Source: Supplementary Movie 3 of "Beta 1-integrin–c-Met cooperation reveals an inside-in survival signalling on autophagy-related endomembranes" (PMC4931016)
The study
The authors ask how the receptor tyrosine kinase c-Met and the adhesion receptor β1-integrin influence each other's trafficking and signalling, in several cultured cell lines, both attached and in suspension.

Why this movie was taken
It is part of the description of the "c-Met-GFP cells", a human HEK-293 line (T-REx-293) in which tetracycline switches on expression of c-Met fused to GFP. Cells were cultured on plastic, tetracycline (0.1 µg/ml) was added, and living cells were filmed by low-light time-lapse microscopy. Green is c-Met-GFP fluorescence, in a single panel; the matching phase-contrast view is a separate movie, so cells without GFP signal may not be visible here. The caption gives one picture every 10 min for 16 h, but the file has 282 frames, more than that implies, so the real time per frame is uncertain. No clock or scale bar is visible in the frames supplied, and the scale is not known.

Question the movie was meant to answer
After tetracycline is added, how does the c-Met-GFP signal change over time, and what happens to the shape, arrangement and attachment of the cells?

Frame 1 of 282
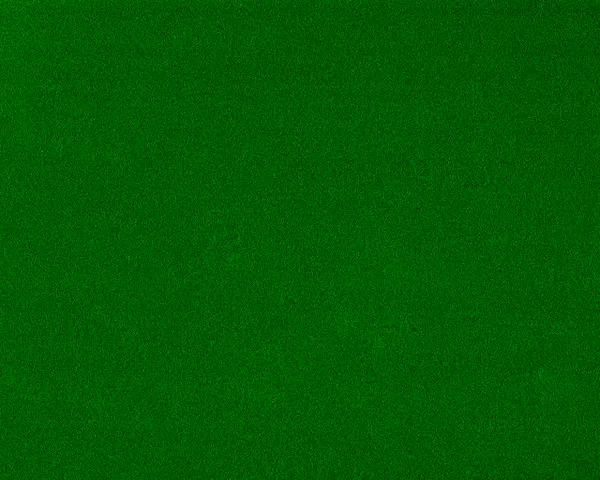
These human HEK-293 cells carry a c-Met-GFP gene under a repressible promoter, and at this first frame the gene is effectively silent. In T-REx lines generally, the Tet repressor sits on operator sites beside the promoter. Tetracycline binds the repressor and pulls it off the DNA, so transcription can start. The new receptor must then be made in the ER, glycosylated, cut in the Golgi from a single-chain precursor into its two-chain form, and carried to the plasma membrane, while its GFP folds and matures. Signal should therefore lag the drug, probably by an hour or more.

c-Met normally answers HGF by dimerizing, phosphorylating itself and entering endosomes, and it can drive cells to spread or scatter. In other cells, highly expressed c-Met can be phosphorylated without ligand (PMC2362268), and c-Met signalling often activates integrins and adhesion rather than weakening them (PMC9624249). Making the receptor may therefore change how cells hold to the plastic, in either direction. The movie can test for such changes, but not show their cause.

Here no cell outline rises above camera noise and diffuse background. The matching phase-contrast view of the same field shows that the cells are nevertheless there, as an almost continuous sheet of flattened, angular cells with a bare margin along one side. They start attached and spread.

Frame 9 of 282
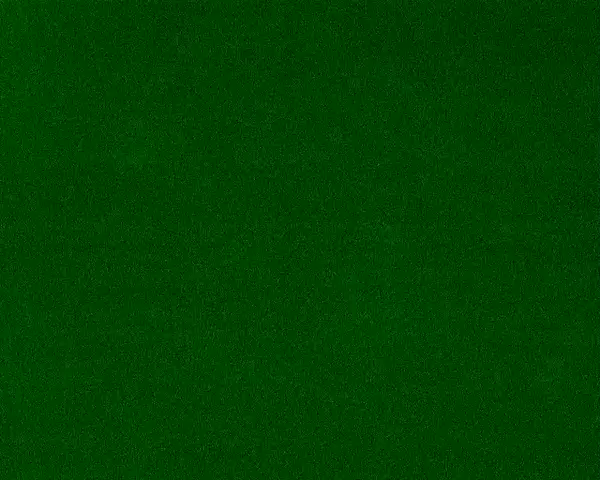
The cells still show no c-Met-GFP that can be told from background, so the system is probably still in the lag between tetracycline entering and fluorescent receptor building up. Repressor release and transcription may already be under way, but neither would be seen until enough receptor has been translated and its GFP has matured.

The only clear change in fluorescence is that the whole field dims late in the interval, over a few frames. A field-wide step like this points to illumination, exposure or display scaling rather than to cells losing receptor, which would fade cell by cell. The lower background leaves a few faint, cell-sized patches slightly easier to pick out. These could be the first weakly expressing cells, promoter leak or autofluorescence; steady brightening at fixed sites would favour induction.

Cell shape and contacts remain unreadable in fluorescence. The paired phase-contrast view is out of focus here, but it shows a long process at the sheet's free edge already pulling back. Some retraction therefore precedes detectable receptor.

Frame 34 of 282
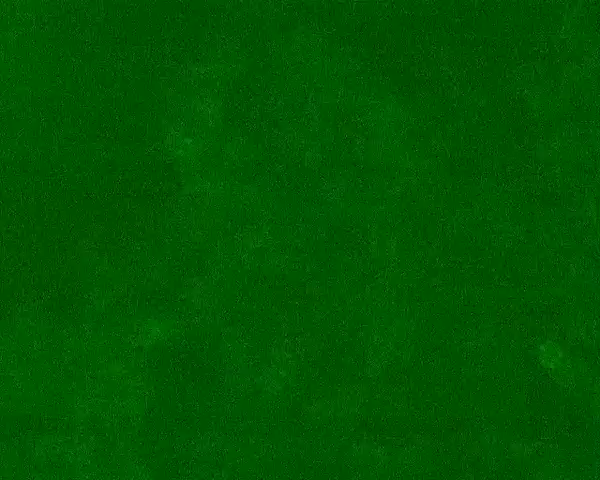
The cells have probably passed out of the lag and begun to accumulate fluorescent c-Met-GFP. The fixed pattern of brighter patches rises out of the noise gradually, from about frame 20, and keeps strengthening while the background levels off. An illumination change alone would not explain this. One compact cell stands out from the others and brightens at nearly the same spot. In the matching phase-contrast view it is an ordinary cell within the sheet, so its neighbours are present but too dim to see. That makes a dying, autofluorescent cell less likely.

The onset is uneven, perhaps because cells differ in transcription. One patch contains a small bright point, possibly receptor passing through the ER or Golgi near the nucleus, but noise hides any membrane outline.

The sheet also begins to open. Next to one bright edge cell, a dark, smooth-edged area appears in fluorescence. In the phase view it is a real cell-free gap, first visible at about frame 22 and roughly ten cells in area by now. The cells around it are therefore pulling apart while the receptor signal is still barely detectable; whether low levels of c-Met are enough to cause this is unknown.

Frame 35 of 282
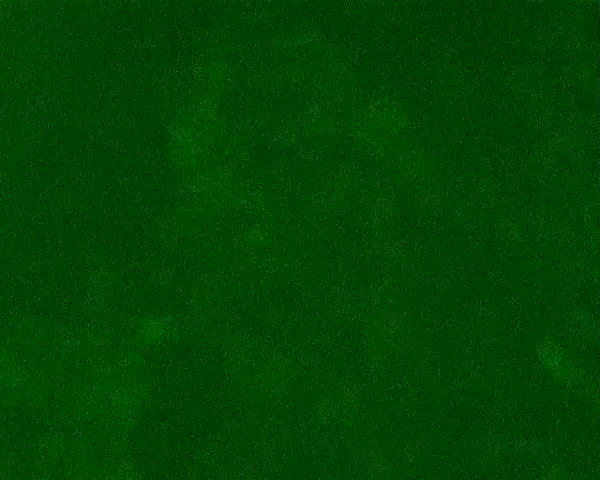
The cells are probably still accumulating c-Met-GFP, but this single frame step is too abrupt to show synthesis itself. The whole background drops by about a fifth, while the contrast between cells and background hardly changes, so the patches stand out more only because the field is darker. The paired phase-contrast view runs on without a jump, so a change in illumination or display is likelier than missing time. The patchwork, including a loose chain of patches and another across from it, suggests that several neighbouring cells now carry weak signal, though their borders are unresolved.

The small bright point no longer shows in its patch, which weakens my suggestion that it was receptor in the ER or Golgi; it may have been noise or a transient speck. The bright compact cell now looks elongated rather than round, but a faint extension was already there. A dim neighbour in the same sheet explains it more simply than spreading in one step.

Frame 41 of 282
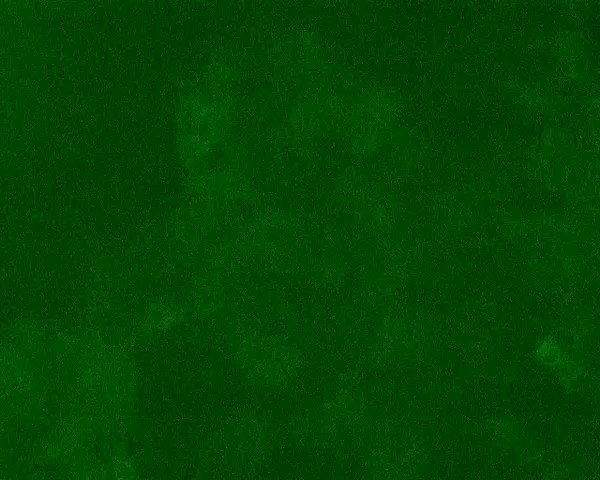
The cells now look like a connected, weakly expressing sheet, because c-Met-GFP is still accumulating in many of them. The background stays nearly steady while several patches keep their places and gain clearer edges, favouring receptor build-up over the lighting change that complicated the last step. Mottling within the upper cluster may be nuclei excluding receptor, but no membrane rim is secure.

The signal-free gap between the clusters widens by about a third over these few frames and takes on a smooth, arched border. The phase-contrast view confirms that it is bare plastic, so the sheet is drawing back from this opening. A smooth, curved edge is what a sheet under tension would form. The bright cell at the apex goes from compact to elongated along the border, then dims. It was probably stretched along the retreating edge, spreading the same receptor over a thinner profile; contraction of an ordinary HEK-293 sheet would suffice without c-Met signalling.

The bright compact cell keeps a bright body and a separate dim appendage, so its apparent elongation in the last note was probably a neighbour. No cell visibly detaches.

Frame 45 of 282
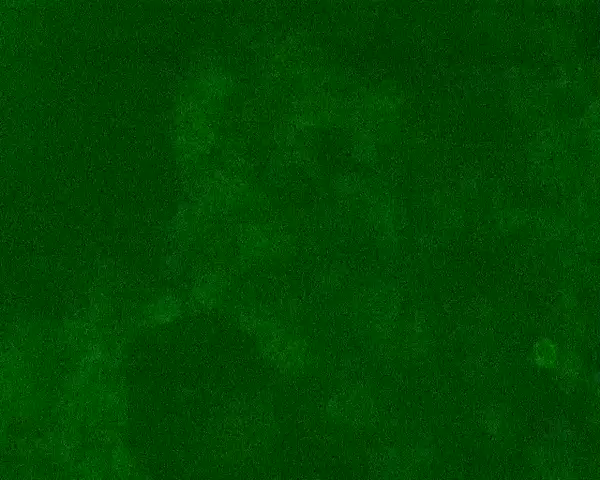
The cells around the gap are still drawing back from it while they accumulate c-Met-GFP, and individual edge cells now stand out. The gap widens by roughly a tenth to a fifth, mostly on its far flank, even though the background rises and falls back in between. The cell on that flank changes from a broad patch to a band along the edge, which fits stretching as the border retreats. No cell visibly detaches, so the edge is moving as a sheet rather than shedding cells.

At the apex, two compact cells now sit side by side. The second occupies a site that already had faint signal, so a neighbour gaining receptor or rounding up fits better than a division. The first is compact again, so the flattening I inferred earlier was at most transient.

The bright compact cell away from the gap now shows a brighter rim around a dim centre. This could be receptor at its plasma membrane, or in ER around a receptor-free nucleus; at this noise level neither is secure.

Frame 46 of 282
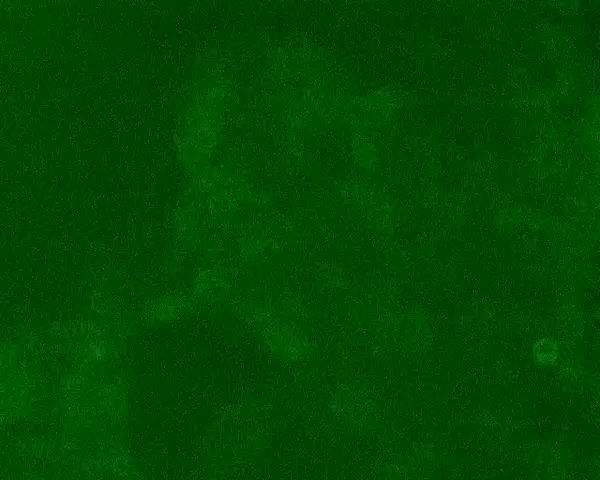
The cells did not visibly change over this single step: the clusters, the gap and the two neighbours at its apex all keep their places. Some patches inside the upper cluster look softer, but this is no larger than the flicker between frames, so it does not show receptor being lost or moved. Any c-Met-GFP made in this time is too little to see, as expected if receptor builds up slowly.

The bright compact cell again has a brighter rim around a dim centre, which makes a real ring more likely than noise. Receptor at the plasma membrane would look brightest where the membrane is seen edge-on, but receptor in ER packed around a large, receptor-free nucleus would look much the same. In the phase-contrast view this cell lies among attached neighbours and looks intact, so it is better read as an early or strong expresser within the sheet than as a rounded or dying cell.

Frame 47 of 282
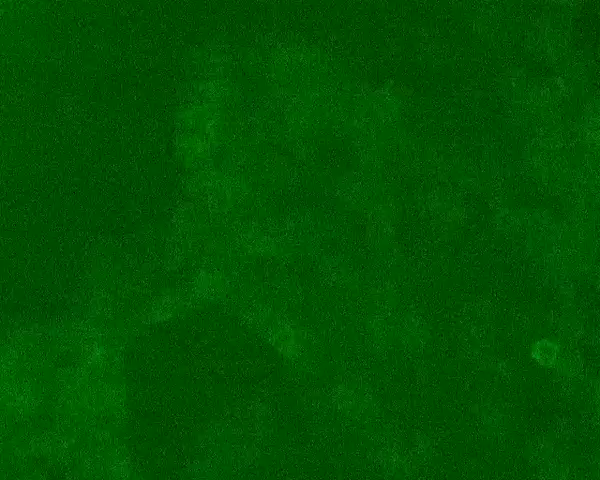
The cells show no clear gain in c-Met-GFP over this single step. The field brightens slightly, but the signal-free gap brightens with it, so this is background rather than new receptor. The clusters, the gap and the two cells at its apex keep their places, and no cell visibly detaches. The cell on the gap's far flank looks more compact than the band it formed earlier. That change is within frame-to-frame flicker, so one step cannot show that it was released from stretch.

The bright compact cell keeps its rim and dim centre for a third sampled frame, so the ring is probably real structure. Receptor at the plasma membrane or in ER around the nucleus would both fit. Its circular outline in fluorescence need not mean that it has rounded up from the plastic, because in the phase-contrast view it is still packed among attached neighbours.

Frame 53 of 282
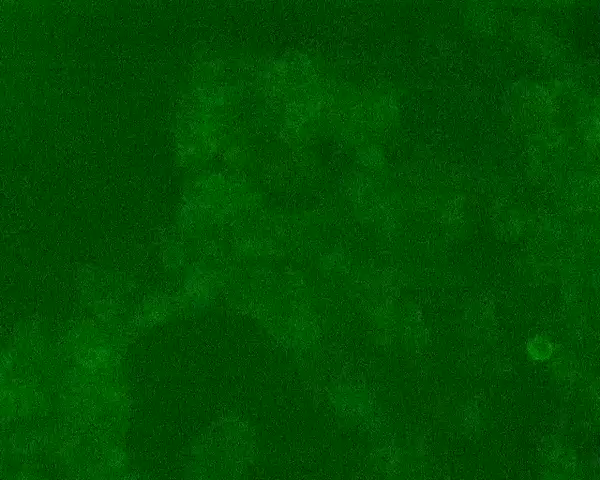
The attached cells are still slowly accumulating c-Met-GFP, and the gap between them keeps widening, by about a quarter in area. The upper cluster separates more clearly from the dark area outside it, and several patches stand out at fixed sites. The broader dark areas inside the cluster look too large to be single nuclei, so my earlier reading of the mottling as nuclear exclusion does not cover them. In the phase-contrast view one coincides with a small opening in the sheet, and another with cells that look normal and so must express weakly.

A domed patch in the lower part of the gap is now clearer where only faint signal showed before. In the phase view it begins as a strip of cells on the gap's flank. As the border retreats past it, the strip is left as a rounded mound surrounded on most sides by bare plastic. It is therefore a stranded group gathering up, not cells migrating in. The gap's arched upper border holds.

The bright compact cell keeps its peripheral ring and shifts slightly, less than its own diameter. It still sits among dim neighbours, so it may simply be moving with the sheet.

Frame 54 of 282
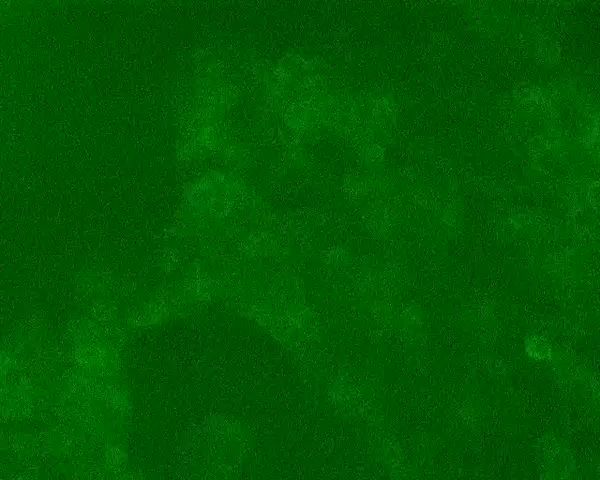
The cells show no clear gain in c-Met-GFP over this single step. The gap and the dark area outside the upper cluster brighten slightly along with the cells, so most of the rise is background rather than new receptor. Clusters keep their places, and no cell visibly detaches or enters the gap. The arch looks a little more pointed at its apex, but one noisy frame cannot show that the edge cells moved. The domed patch inside the gap persists, supporting resident cells there.

Within the upper cluster, one broad patch now looks rounder, with a hint of a dimmer middle. It may be a cell or tight group whose receptor surrounds a nucleus, but it needs to persist before counting as structure.

The isolated cell stays put and compact, while its ring blurs into a patchy disc. A slight focus change or noise explains this more easily than receptor moving inward, so whether its fluorescence lies in the membrane or ER remains open.

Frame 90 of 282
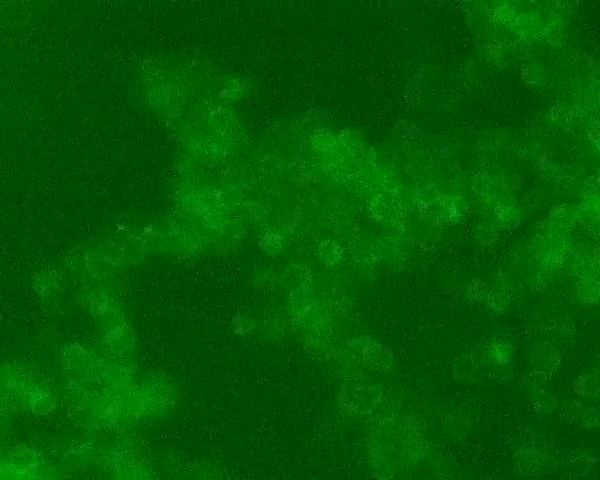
The cells are now clearly accumulating c-Met-GFP and, as they do, drawing together into thick clumps and cords. Signal climbs across the clusters while cell-free areas stay dark or darken, so receptor is building up, though thicker, piled-up cells would also look brighter.

The arched edge held for the first half of the interval, then gave way: its cells gathered into a cord above and a strand beside it, and the gap expanded between them. Another opening widened on that strand's far side, and the upper cluster's outer edge pulled inward. Cell-cell pulling is probably outcompeting grip on the plastic. Less β1-integrin adhesion could contribute, but HEK-293 cells adhere loosely anyway (PMC7728786), and light stress remains possible.

More rounded cells now show rims, some persistently, making membrane or perinuclear receptor likelier than one dying cell's autofluorescence. The bright compact cell moves more than its own diameter. In the phase-contrast view it belongs to the contracting layer, so it is probably being carried by its neighbours rather than crawling alone.

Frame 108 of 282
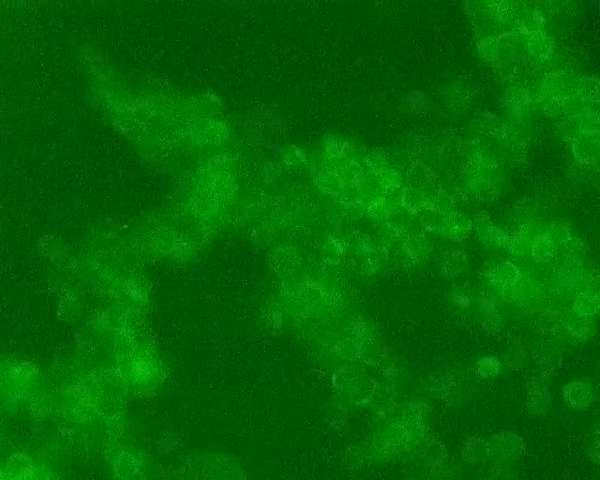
The cells keep gathering into thicker cords while c-Met-GFP probably still builds up. On the far side of the central cluster, a diffuse sheet has resolved into brighter bands around a new opening. A channel beside that cluster widens, then becomes bridged as the two groups come into contact. Cell-cell pulling still fits, and crowding itself adds to the brightness.

The upper lobe does the opposite: its tip creeps steadily outward and tapers, so some cells can still grip and crawl on the plastic. This qualifies my earlier picture of this cluster simply pulling inward. It could be ordinary HEK-293 motility or a c-Met-driven response; the movie cannot distinguish them.

Cells in the central cluster now show brighter outlines, and a curved line persists in the strand below for much of the interval. Receptor reaching the plasma membrane, including contacts, is more likely, though overlapping membranes or sharper focus could contribute. A ringed cell beside the cluster becomes incorporated into it, while the isolated cell drifts slightly but stays rounded.

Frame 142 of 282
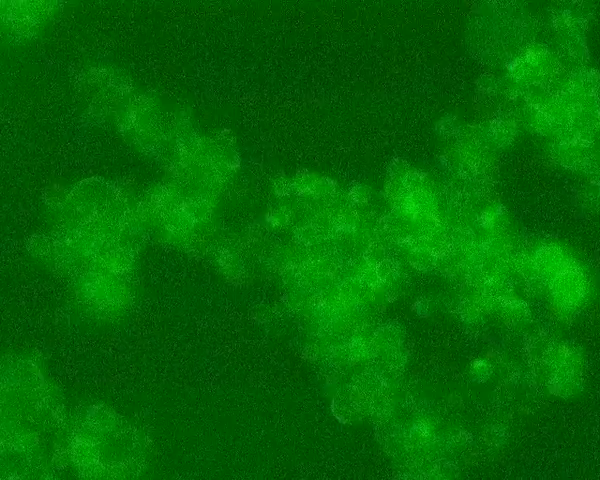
The c-Met-GFP cells are now pulling their network apart into separate, thicker aggregates. The strand beside the large gap thins at its lower end and parts from the cluster below. Its bright free end then draws back faster toward the upper cord and rounds into a clump, as expected if the strand was under tension. In the phase-contrast view this end carries a large swollen sphere, so some of its brightness is thickness. The cluster left behind also becomes lobed.

The bridge from the cord to the central cluster fades to a faint link in fluorescence, but in the phase view it is still a broad, continuous band of cells. It probably consists of weakly expressing cells, so a fluorescent gap here is not yet a broken contact. The upper lobe's bright tip blunts and draws back, yet flat, dim processes at its tip still hold the plastic. Grip is thus lost unevenly; whether c-Met or β1-integrin tips that balance is unknown.

The central cluster packs tighter, and its once-visible cell outlines blur, probably because cells pile above the focal plane. Signal summed over the field still rises by about a fifth, so receptor build-up continues beyond what crowding explains. A blurred clump also enters at the upper edge, perhaps by migration or drift of a loosely held aggregate.

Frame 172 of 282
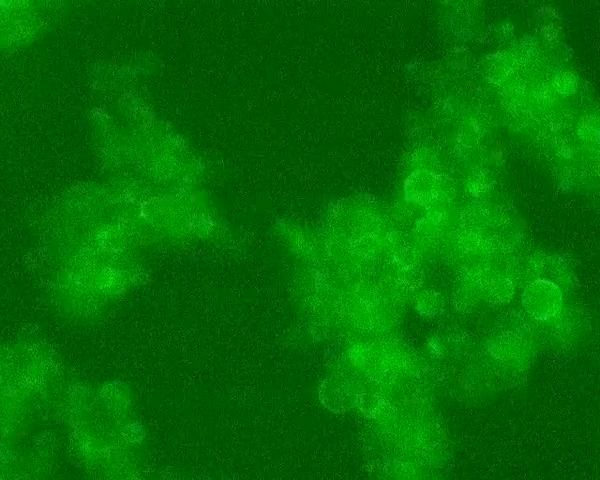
The c-Met-GFP cells are now rounding individually as well as gathering into aggregates. The faint link between the cord aggregate and the central cluster beads into a few small round cells, some joining the cluster, until an almost clear gap remains. The phase-contrast view shows the same bridge fraying and parting, so this contact really fails. Cohesion and weak grip on plastic fit, though beaded cells could also be dying.

On the central cluster's outer flank, a diffuse mound resolves into a large sphere whose thin rim persists and sharpens. Receptor at the plasma membrane is now the likeliest source of such rims, though sharper focus helps reveal them. Another smooth bulge enlarges on the lower edge, and a large dim sphere beside the upper aggregate later disappears. In the phase view that sphere is a smooth, empty-looking bubble, which fits a giant bleb or a swollen, stressed cell; neither receptor toxicity nor light damage can be excluded.

The bright compact cell, previously almost stationary, travels more than two diameters into the cluster's shrinking opening, crawling or drawn in by contracting neighbours. The densest parts brighten modestly, but signal summed over the field stays level, so thickening alone could explain that gain and net receptor build-up has probably stopped.

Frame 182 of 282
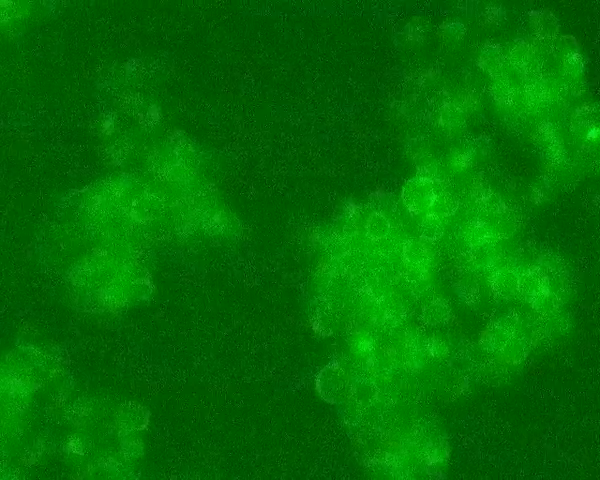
The c-Met-GFP cells keep compacting, and the large rimmed sphere on the central cluster's flank collapses. Over the first few frames it loses its smooth outline, shrinks to roughly half its width and brightens, then blurs into the cluster. A swollen cell or bleb retracting would crowd the same receptor-bearing membrane into less area, so this brightening need not mean new synthesis. Division of a rounded mitotic cell is possible, but two daughters are not resolved.

The rimmed cell at the cluster's neck holds its sphere throughout, so this is not a general collapse. The bulge on the lower edge shrinks somewhat, and another thin ring sharpens near the upper margin.

The central cluster's pointed tip draws in, widening its gap from the cord aggregate, whose outer edge also retracts while small round cells stand out at its top. Cohesion with weak grip still fits. The cluster's small opening largely fills, hiding the once-isolated cell among its neighbours.

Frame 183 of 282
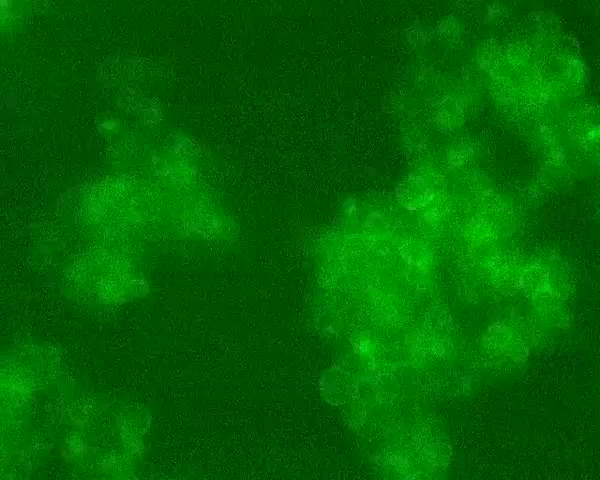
The c-Met-GFP cells keep their aggregates through this single step, with no sign of new spreading, detachment or a clear gain in receptor. What changes is how well individual membranes show. In the largest aggregate, the rimmed cell at the narrow upper junction loses most of its outline but keeps a bright lower arc, and a thin ring nearby fades into a patchy blur. The sphere on the lower flank keeps its place and size but now looks like a filled disc.

Receptor leaving the membrane by endocytosis could erase rims, but it would be unlikely to do so in several cells at once. Internal puncta are no test here: confocal views of this line show many receptor-bearing vesicles as well as membrane outlines, and this wide view would blur them. The matching phase-contrast view runs smoothly through the step and overall sharpness hardly changes. Slight shifts of cells through the focal plane, together with the darker background, therefore fit better than missing time or internalization.

The smaller aggregate across the gap shows a slightly deeper notch between its lobes, consistent with continued compaction, though one step cannot establish it.

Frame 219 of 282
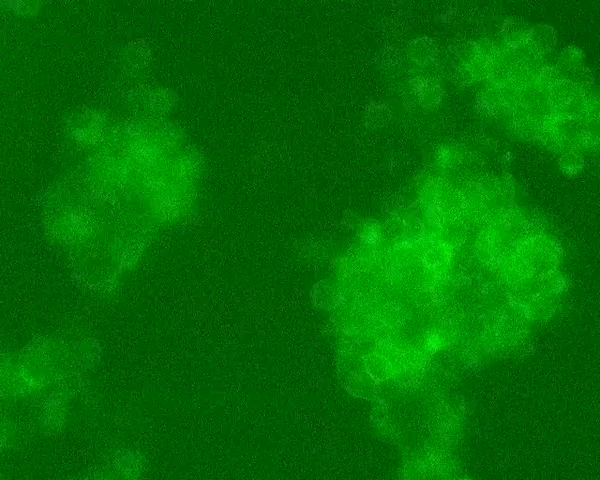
The brightly fluorescent c-Met-GFP cells now gather into separate, rounded aggregates, while weakly fluorescent cells still join some of them. The two arms between the largest aggregate and its upper neighbour fail early in fluorescence: the outer one goes first, and the inner thins to a few dim cells. In the phase-contrast view the outer contact also opens, but the inner arm persists as a neck of cells, some flat and elongated on the plastic. Flat dim cells also form a strand between the smaller aggregate and the lower-corner group. The bright cells are thus mostly rounded and piled up, and the cells that remain spread are mostly dim. That pattern would fit receptor level affecting grip, but thin cells also look dimmer, so it is only a correlation.

The aggregates smooth their edges, and the largest mostly fills its inner opening. Cell-cell contacts behaving like surface tension, with weak grip on plastic, would produce this; a c-Met or β1-integrin role remains a guess. The smaller aggregate's notch fills as its lobes merge, so the deepening I noted was not lasting.

The rimmed cell at the neck soon shows a bright arc again before blending into the mass, favouring a focal effect over c-Met internalization. The largest aggregate brightens somewhat, but signal summed over the field falls slightly, so packing is the simpler explanation.

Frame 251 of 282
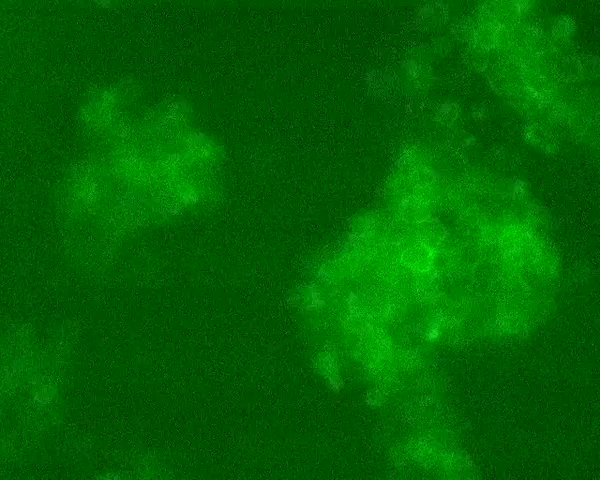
The c-Met-GFP aggregates have stopped compacting steadily, and their receptor signal is now falling while most cells stay in place. Signal above background drops by about a tenth in the largest aggregate, whose area hardly changes. Slower synthesis, receptor degradation, bleaching or cell damage could each contribute, and the movie cannot separate them.

On the largest aggregate, round cells bulge from the lower outer flank midway through the interval and end as a protruding lobe, so the edge smoothing I described did not last. The stalk below it looks dim, but in the phase-contrast view it remains a broad column of cells. The lower-corner group fades in fluorescence, yet its cells also remain, and flat, very dim cells extend from it across the cleared plastic. Those cells can still adhere and spread. Below the smaller aggregate a granular, beaded mass appears in the phase view, probably dying cells or blebs.

The rimmed cell in the core keeps its ring throughout, which favours receptor retained at the membrane over wholesale internalization. The large sphere on the opposite flank sharpens its rim, then loses it in the last step, when small dim round bodies also appear in the gap beside the neck. A small change in focal height fits both, though shed cells or blebs are possible.

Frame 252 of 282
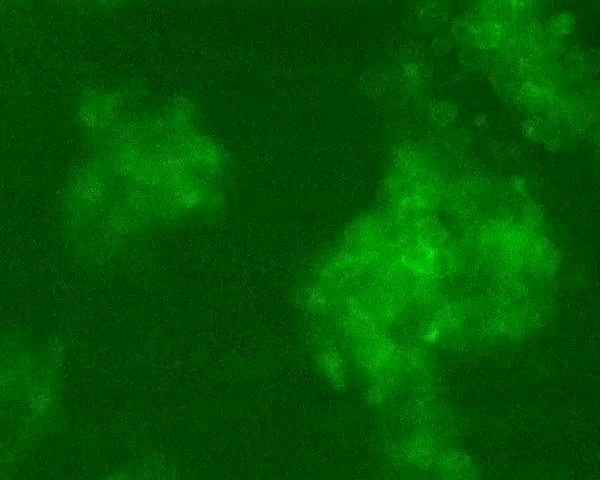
The c-Met-GFP aggregates hold their arrangement over this single step, with no clear spreading, detachment or gain in receptor. The protruding lobe on the largest aggregate's outer flank and the dim stalk below it both remain, so the marginal loosening neither advances nor reverses.

In the gap above the neck, two small round bodies stay nearly in place and look slightly more distinct, while a third fades. Persistence makes the first two more likely to be real cells or shed blebs than noise, and their lack of drift suggests they are still loosely held. Whether they are living or dying cannot be told.

The rimmed cell in the core keeps a bright arc on its lower side but loses the upper part of its ring. Because some bodies sharpen as this rim softens, a small focus change affecting cells at different heights fits better than c-Met internalization, and no new internal puncta are resolved. The cell-free background dims too, so slight fading elsewhere is not evidence of receptor loss.

